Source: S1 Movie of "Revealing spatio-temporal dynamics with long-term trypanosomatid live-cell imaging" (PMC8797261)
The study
The authors confine Trypanosoma brucei, a highly motile flagellated parasite that tolerates immobilization poorly, in small volumes of liquid medium inside cast agarose microwells, so that living cells stay motile but remain in the imaging plane. They then use the method to study the parasite's cell cycle and loss-of-function phenotypes.

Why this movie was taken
It is the initial test of the microwell approach. The cells are procyclic (insect-form) Lister 427 carrying the SmOx system for tetracycline-inducible expression; no drug or RNAi is applied. Imaging is DIC only (grey), with no fluorescent marker. Two neighbouring wells, each 100×100×5 μm, are shown side by side; at the start the left holds two cells and the right one. 40×/1.3 NA oil lens, 30 ms exposures, one frame every 10 min for 24 h, without environmental control. Scale bar 20 μm; playback 2.5 frames per second.

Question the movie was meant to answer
How do the parasites behave, and does their number or condition change, when confined in microwells and imaged by DIC for 24 h?

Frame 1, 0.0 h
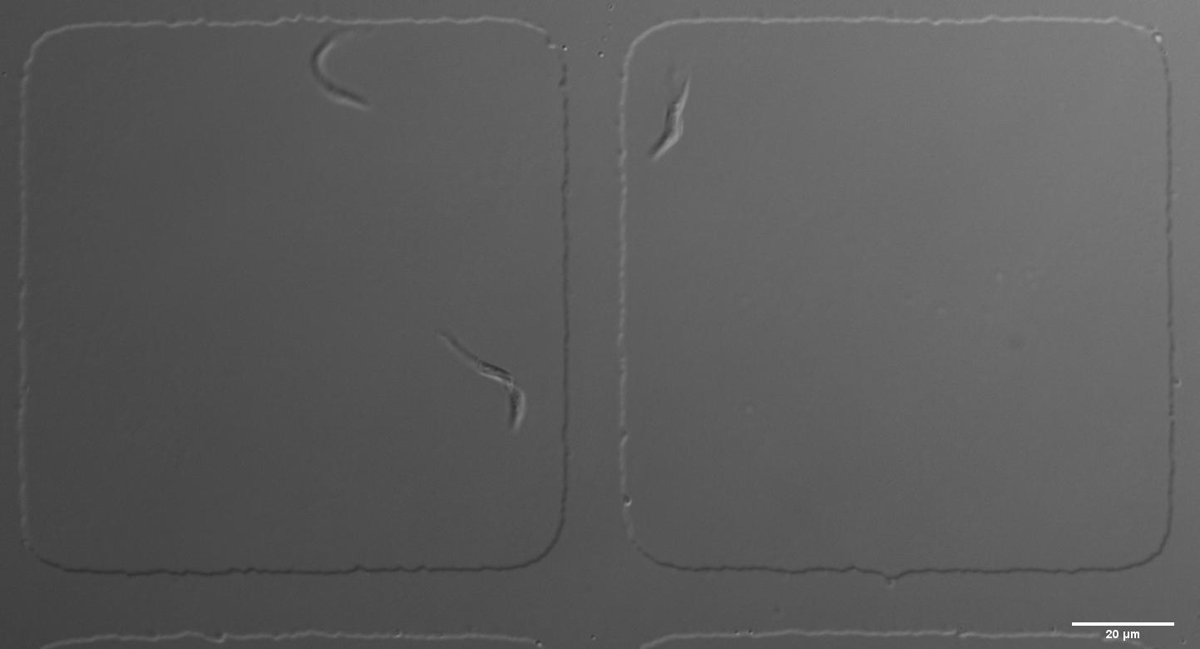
Each well confines one or two procyclic *Trypanosoma brucei*, the tsetse-midgut form, in a film of medium 5 μm deep, so the parasites can swim but can hardly leave the focal plane. From other work, a corset of microtubules beneath the membrane gives the cell its tapered shape. A single flagellum emerges near the posterior end and runs forward attached along the body, so its beat, which usually travels from tip to base, bends the whole cell and drives it flagellum tip first. Before dividing, the cell builds a new flagellum beside the old one, duplicates its kinetoplast and nucleus, then cleaves lengthwise; in culture at about 28 °C this takes roughly 9 h. With no RNAi induced, 24 h tests whether confinement, repeated imaging and uncontrolled temperature still permit swimming and division.

The three founders look intact: slender, roughly 20 μm long and differently bent, one into a smooth C and another sharply kinked, as expected of flexible cells caught in mid-beat, though one frame cannot prove motility. The kinked cell is the longest and thickened midway, so it may be further through its cycle, but DIC here does not resolve a second flagellum or the nuclei. Most of each well is empty, leaving room for progeny.

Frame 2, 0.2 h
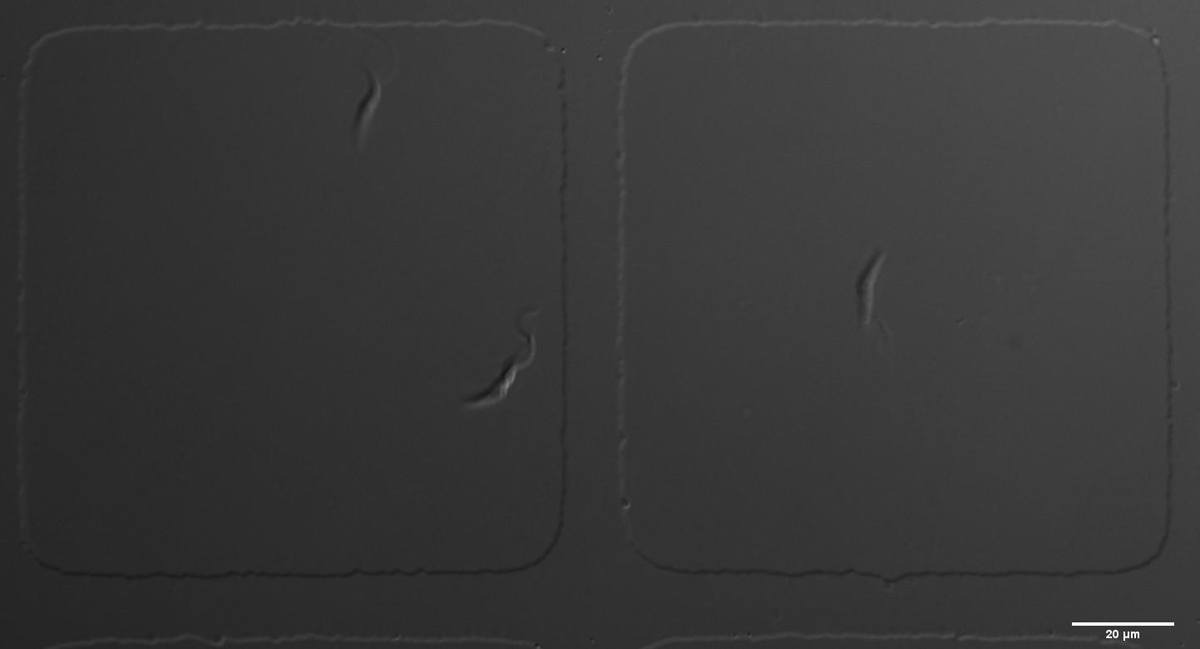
Two parasites are swimming freely, while the third beats in place with its flagellar end at a well wall. The lone cell has left its corner for the middle of its well, a net move of about 50 µm, and the stout cell by the side wall has turned and rebent. The C-shaped founder has swung its body to a new angle, but the faint filament at its thin end still curves to the same stretch of wall. Its flagellum tip is therefore probably held there, by adhesion or by catching at the agarose edge. The separate reorientations and shape changes argue against passive drift in all three. Other work has procyclic cells swimming at about 20 μm per second with occasional tumbles [PMC9536576], so ten minutes hides most of each free path.

The slender, probably anterior ends now show the motor itself: the stout cell throws its thin end into a tight wave, while the other two trail faint filaments, likely flagella blurred by beating or out of focus. Numbers remain two and one, but founders are not synchronised, so a division could come at any time. The stout cell's cycle stage remains unresolved.

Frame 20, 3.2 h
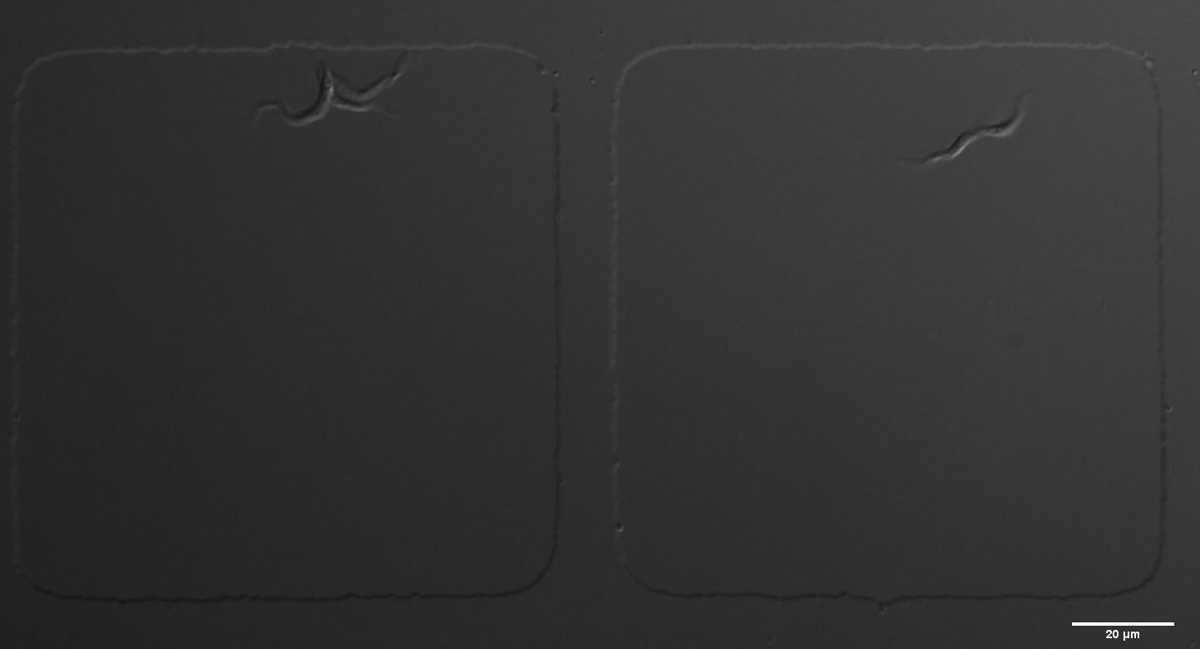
Two founders have divided, giving three parasites in the first well and two in the other. The first division was in its last step at 0.5 h, when two bodies, each with its own flagellum, were still joined through a thin waist; by 0.7 h they swam apart. The parent was the stout cell, because the C-shaped founder stayed at its wall throughout. That founder's flagellum tip kept to within about 2 µm of one spot from 0.0 to 1.3 h while the body swung around it, so the tether did not stop the beat; the cell was free by 1.5 h.

The lone founder is a single body until about 2.2 h, looks looped or doubled at 2.3 h, and gives two short, well-separated cells from 2.5 to 3.0 h. Two divisions in 2.5 h fit founders loaded at different stages, two of them late in the cycle.

The first well's three cells now meet at the wall as a branched tangle. In the other well the two free sisters have met again, overlapping end to end as one wavy body about 30 μm long. Such a chain therefore cannot by itself be read as unfinished cytokinesis. Changing bends and positions show that motility has survived early confinement.

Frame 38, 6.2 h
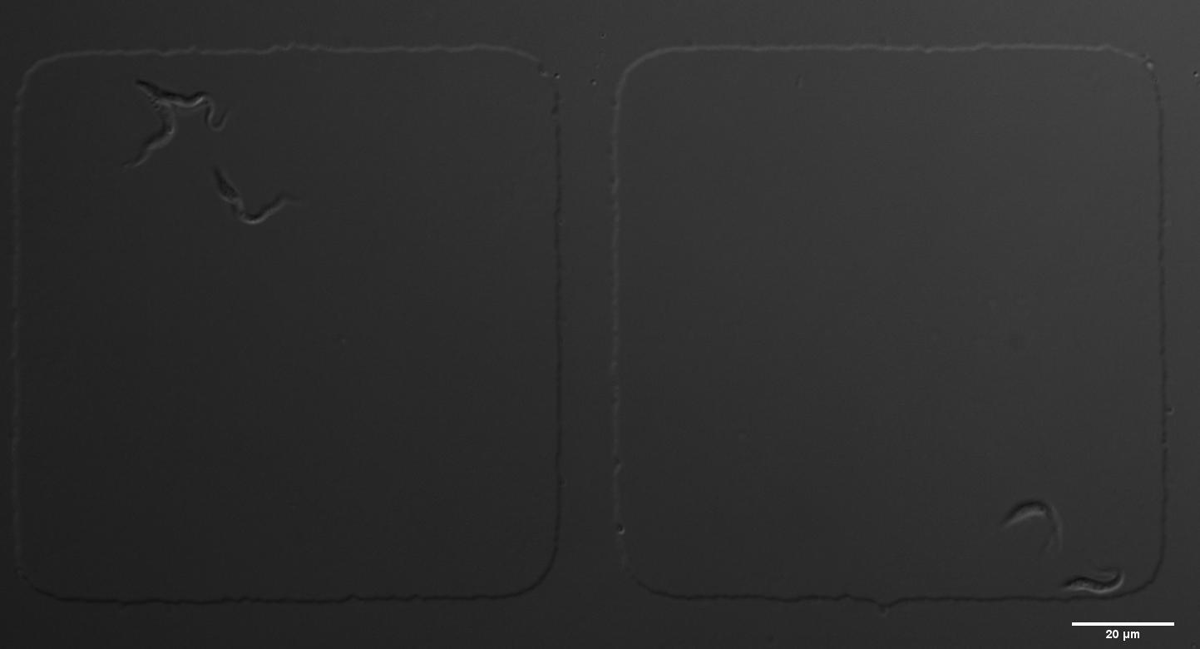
Confinement is holding at five swimming parasites. In the first well, three separate cells at 4.2–4.7 h support reading the earlier tangle as three crossing bodies. The present Y shape looks like a cell cleaving from its flagellar end, but with one cell beside it, the count of three is kept only if the Y is two overlapping cells; one frame does not decide.

The second well's two sisters, free since 2.5 h, are apart again at 3.5 h and 3.8 h, lie end to end at 3.7 h and again at 5.8 h, and are separate now. Free sisters therefore meet and part repeatedly. Chance crossing, following along a wall, or a brief stickiness between cells could each bring them together; DIC cannot tell which. In other work, the last link in dividing procyclic cells is a thin bridge from the posterior end of the old-flagellum daughter to the side of its sister [PMC4159584], so a chain joined tip to tip is weak evidence for division.

Continuing bends and well-wide relocations show working flagella. The daughters are probably growing and preparing another cycle, perhaps slowly if the room is below 28 °C.

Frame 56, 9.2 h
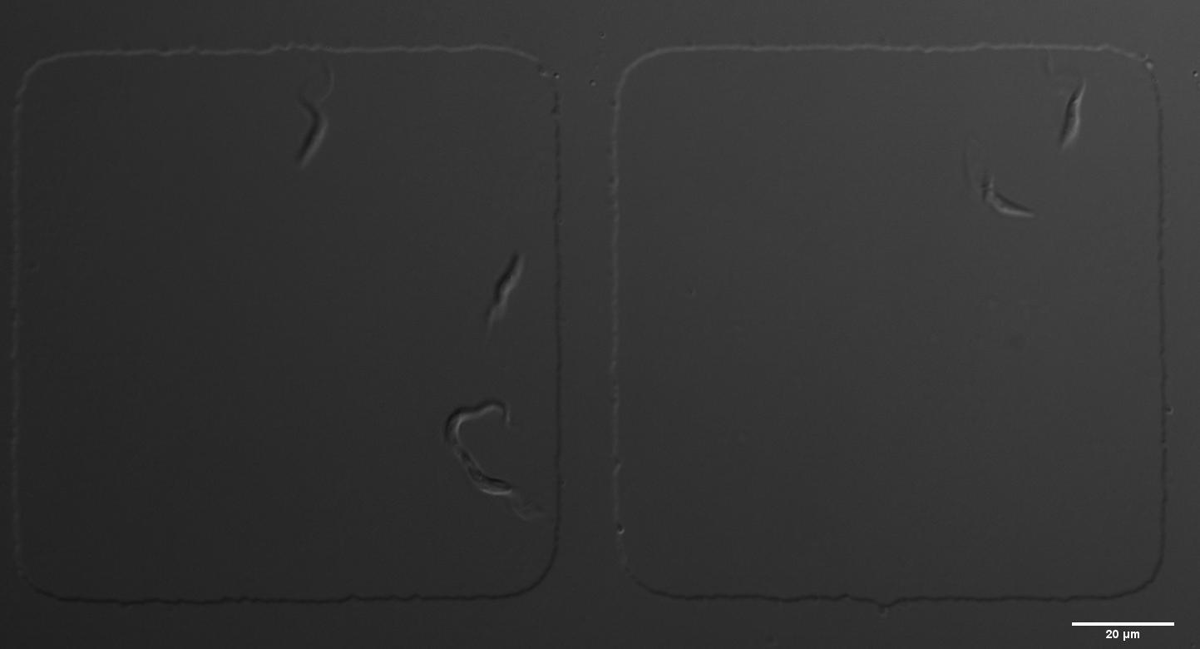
Three founders have now become six parasites, four in the first well and two in the other. The newest cell appeared between the Y shape of 6.2 h and 6.7–6.8 h, when two short cells swam alone and a third body, over 30 µm long, was two cells end to end. A similar pair was pulling in opposite directions from a thin waist at 7.2 h. This may be late cytokinesis, in which outward beating of the two flagella could help part the sisters, or two free cells in contact; the second well's sisters, separate for hours, look just as joined at 7.2 and 7.8 h. Four clearly separate cells swim in the first well by 8.2 h, so division was complete between about 6.5 and 8 h.

The 6.2 h Y may have been this cell cleaving, perhaps with the uncounted third cell lying over it.

Six cells fits each founder dividing once within about one normal cycle, but lineages cannot be followed through the tangles. The long curved body now is probably two of the four cells overlapping, since four separate cells were seen at 8.5 h. The second well's sisters have not divided again, and all cells keep relocating and bending, so confinement has not visibly impaired motility.

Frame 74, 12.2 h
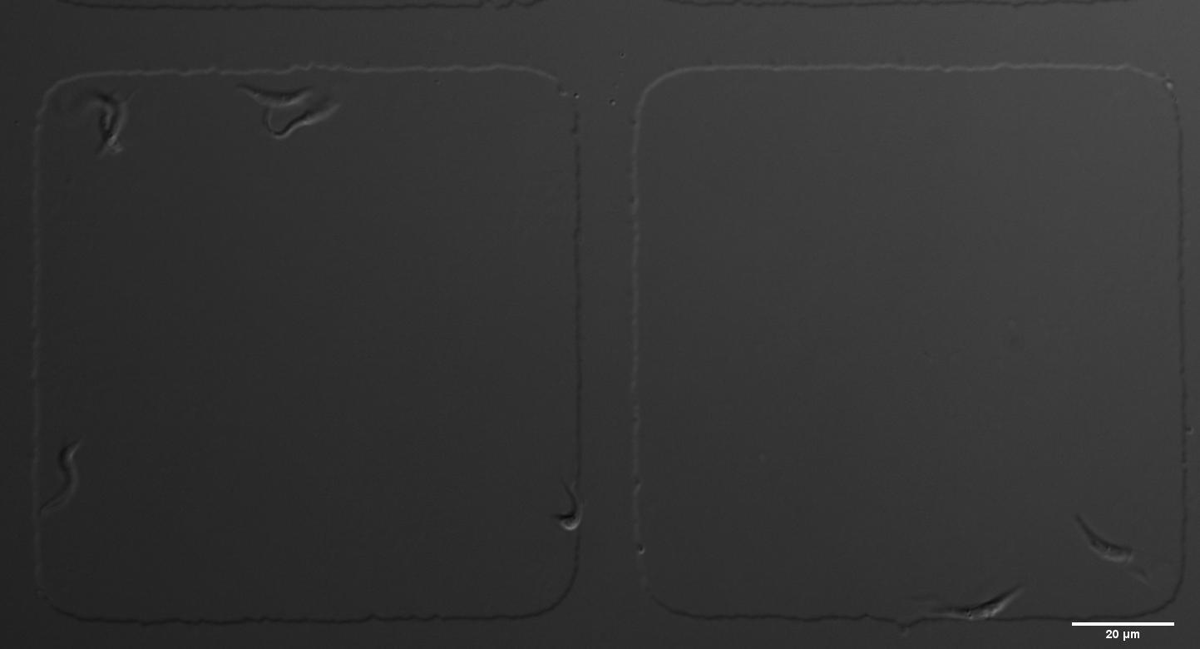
Two more divisions have taken the first well from four parasites to six, while the second well keeps its two sisters. Four separate bodies were swimming in the first well until 11.2 h, when one near the centre had a forked thin end and another by the side wall looked broad and splayed. Both fit cells cleaving from the flagellar end, though neither furrow is resolved. Six bodies can be counted by 11.3 h and are spread around that well at 11.7 h, so the two divisions finished within minutes of each other. The two compact groups now at the wall are therefore best read as pairs, whether touching or crossing.

Near-synchrony would make sense if the dividing cells were the sisters separated by 0.7 h, giving a cycle of about 11 h, perhaps slowed by a cool room, but lineages cannot be traced. On that timing, the second well's sisters, apart since 2.5 h, are not yet overdue. Four-cell counts throughout 9.7–11.2 h support reading the long body at 9.2 h as two overlapping cells. Changing bends and well-wide relocations show that growth and swimming continue together at mid-experiment.

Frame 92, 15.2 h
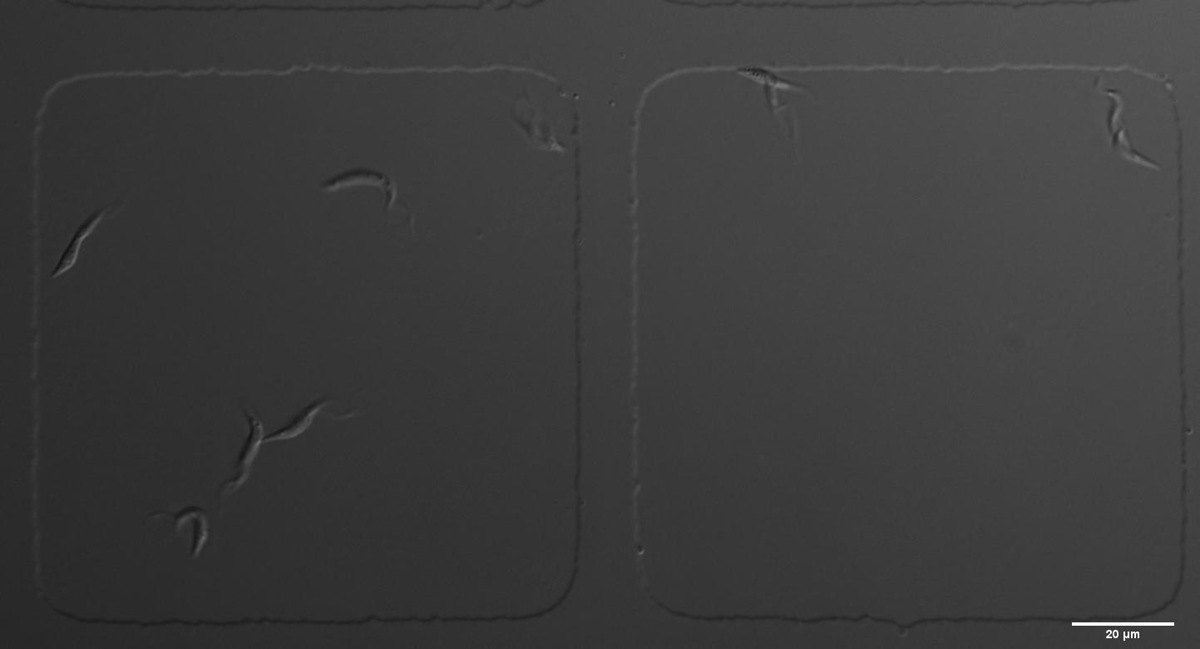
The second well's two sisters now appear to be entering or completing division, while the first well holds at six parasites. One sister, by the wall, has a branched outline consistent with flagellar ends parting as the cleavage furrow moves back. The other, in the corner, bends sharply where two bodies may meet. Both were simple, well-separated bodies at 14.7–14.8 h, so two crossing parents cannot explain both shapes, but a beating flagellum or a tight bend could. Growth supports division: each sister's outline covered about one and a half times the area at 14.5–14.8 h that it did at 4 h, and they have been apart since 2.5 h, nearly 13 h. The count stays at two until free daughters appear.

Before this the sisters spent long spells together, touching in every frame from 12.5 to 12.8 h and from 13.5 to 14.3 h. Such persistence suggests that they hold one another for a while, perhaps by tangled flagella or sticky surfaces, rather than merely crossing.

In the first well, six cells can be counted repeatedly, which supports the two divisions by 11.3 h. The joined-looking pair is therefore probably two parasites touching. Tight gatherings at 14.2 h dispersed by 14.7 h, and the changing bends and positions show that flagellar motility persists.

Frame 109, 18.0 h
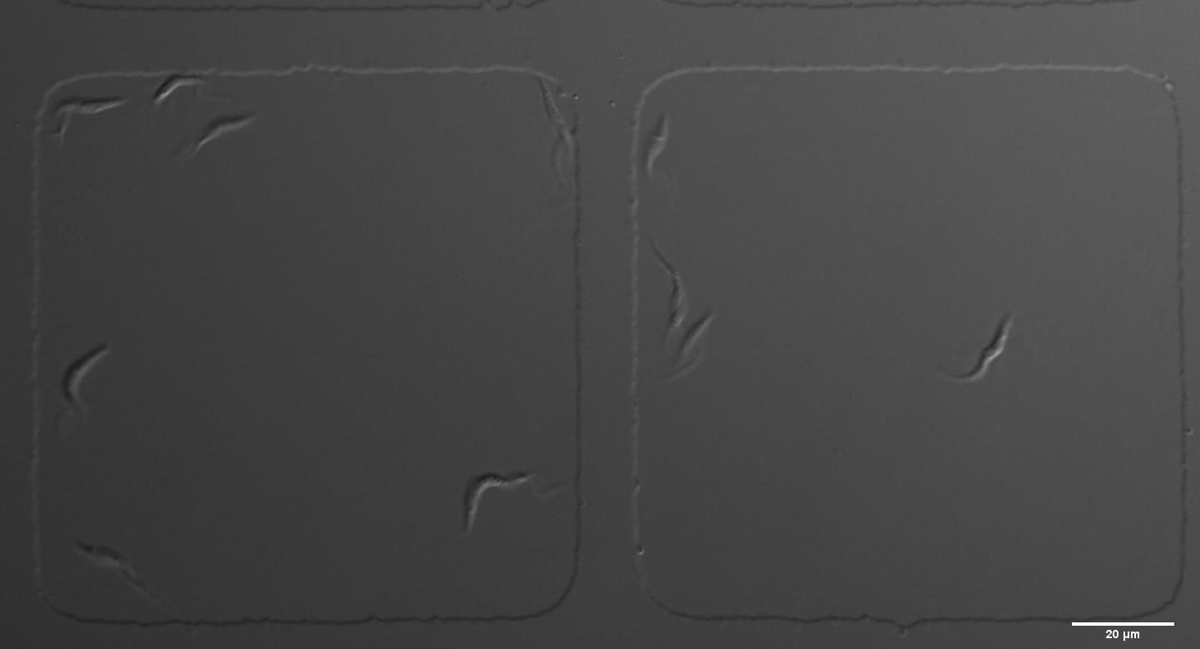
Both sisters in the second well have completed division, so that well now holds four parasites; a further division has probably raised the first well from six to seven. The second well's branched and sharply bent bodies at 15.2 h had given way to four short, separate cells by 15.3 h, and the daughters' outlines are about half their parents' size. This supports reading those shapes as late cytokinesis, with both separations finished within about ten minutes. The sisters divided almost together, about 13 h after parting near 2.5 h, the clearest cycle estimate so far because this well began with a single founder.

One of the four daughters then swung about a nearly fixed flagellum tip close to the wall from about 16.2 to 17.0 h before moving off, probably another passing tether like the one at the start of the movie.

In the first well, six cells fit the frames up to 17.0 h. A crowd along the side wall at 17.5 h may hide a seventh, and seven bodies lie apart now. The parent is unknown; one of the sisters that parted around 7 h would fit a cycle of about 11 h. Changing bends and well-wide moves show that daughters swim soon after separation, so growth and motility persist at 18 h.

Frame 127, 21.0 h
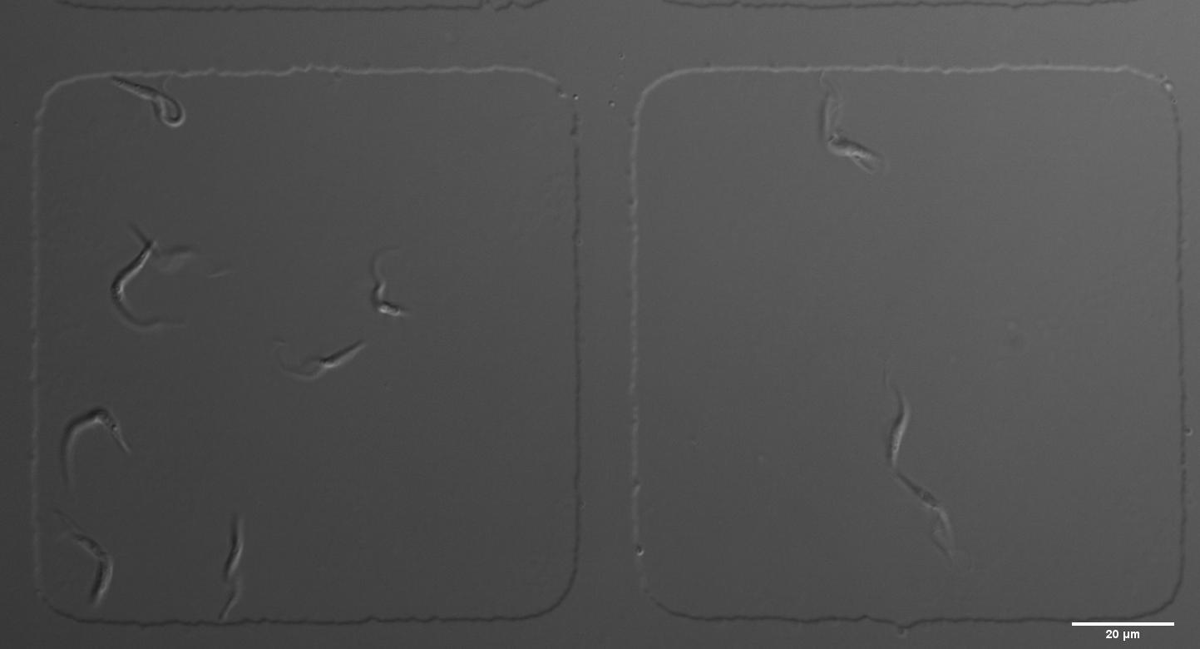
The second well's four parasites are between divisions, but one has become tethered; the first well has probably risen from seven to eight. From 20.3 h one cell in the second well hangs from a wall by its flagellum tip, fixed within about 1 µm in every frame, while its body swings and blurs with beating. The motor still runs, but the cell no longer travels. Adhesion of the flagellum, as attaching stages of related trypanosomatids show [PMC11520290], or a tip caught at the agarose edge could explain it; the movie cannot separate these.

In the first well, eight bodies can be told apart by 20.2 h. Seven distinct cells recur now, and the faint body beside the large curved one is probably the eighth, swimming out of focus. Crowding leaves the division's timing uncertain. It fits the second of the sisters that parted around 7 h, after a cycle of roughly 13 h. A ring-shaped tangle there at 19.0 h was brief, probably one or two coiled cells.

In the second well, two cells touching tip to tip resemble sisters before abscission, but four free cells were there at 20.5 h and were born only around 15.3 h, so this is probably a contact.

The other cells still bend tightly and cross their wells between frames. The first well's cells born near 11.3 h may be due next.

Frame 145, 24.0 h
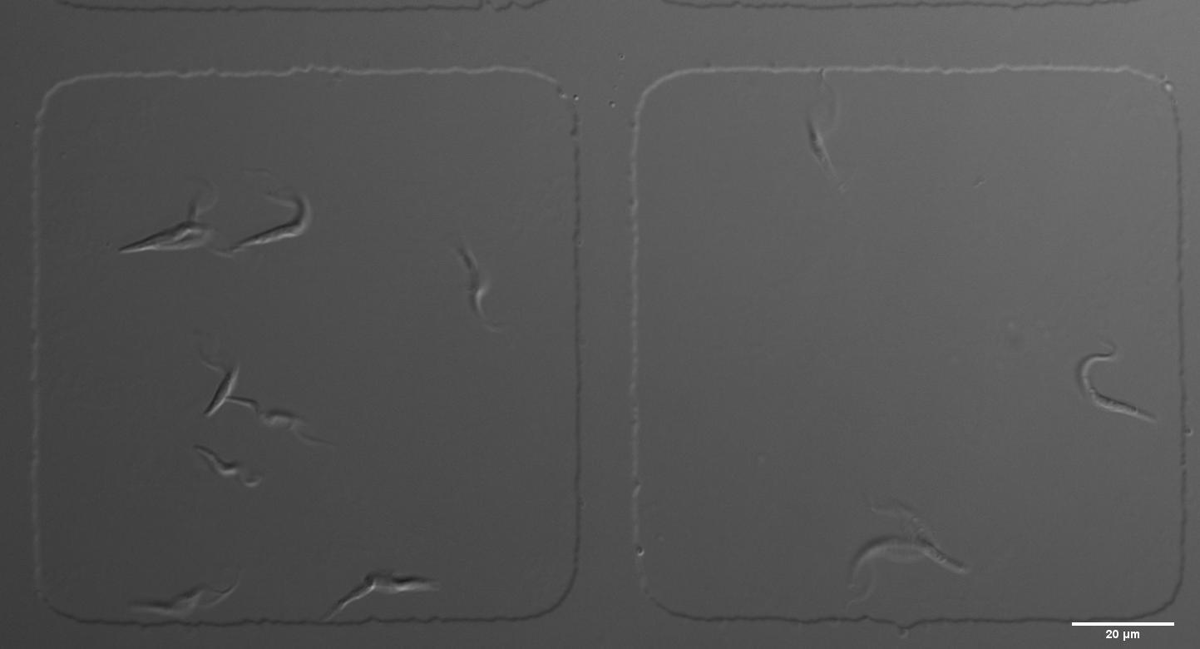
At 24 h the population has probably quadrupled, from three founders to twelve living parasites, eleven of them swimming freely and one tethered. The second well's tethered cell has hung from the same wall spot by its flagellum tip since 20.3 h, more than three and a half hours, still rebending and blurring as it beats. It has lost travel but not motility, and it outlasts the early tether, which released within 1.5 h.

The first well's eighth cell is now secure: at least eight bodies can be told apart, two of them meeting at a T without the symmetry of cleaving sisters. The second well holds four if the broad, double-tailed body by the wall is two crossing cells, as the four separate parasites at 23.0 and 23.5 h suggest.

Two doublings in 24 h fit a cycle of roughly 11–13 h, slower than the usual 9 h, possibly because the room is cool. The second well's cells, born near 15.3 h, are not due before the movie ends.

No further division is shown. The first well's cells born near 11.3 h are due about now, and its thick cell with a branched end could be starting cytokinesis, though a beating flagellum or a second cell would look similar.

Tangles at 22.5 and 23.0 h dispersed, and the free cells still bend and cross their wells, so confinement and DIC imaging visibly spared motility and division, apart from one cell held at a wall.

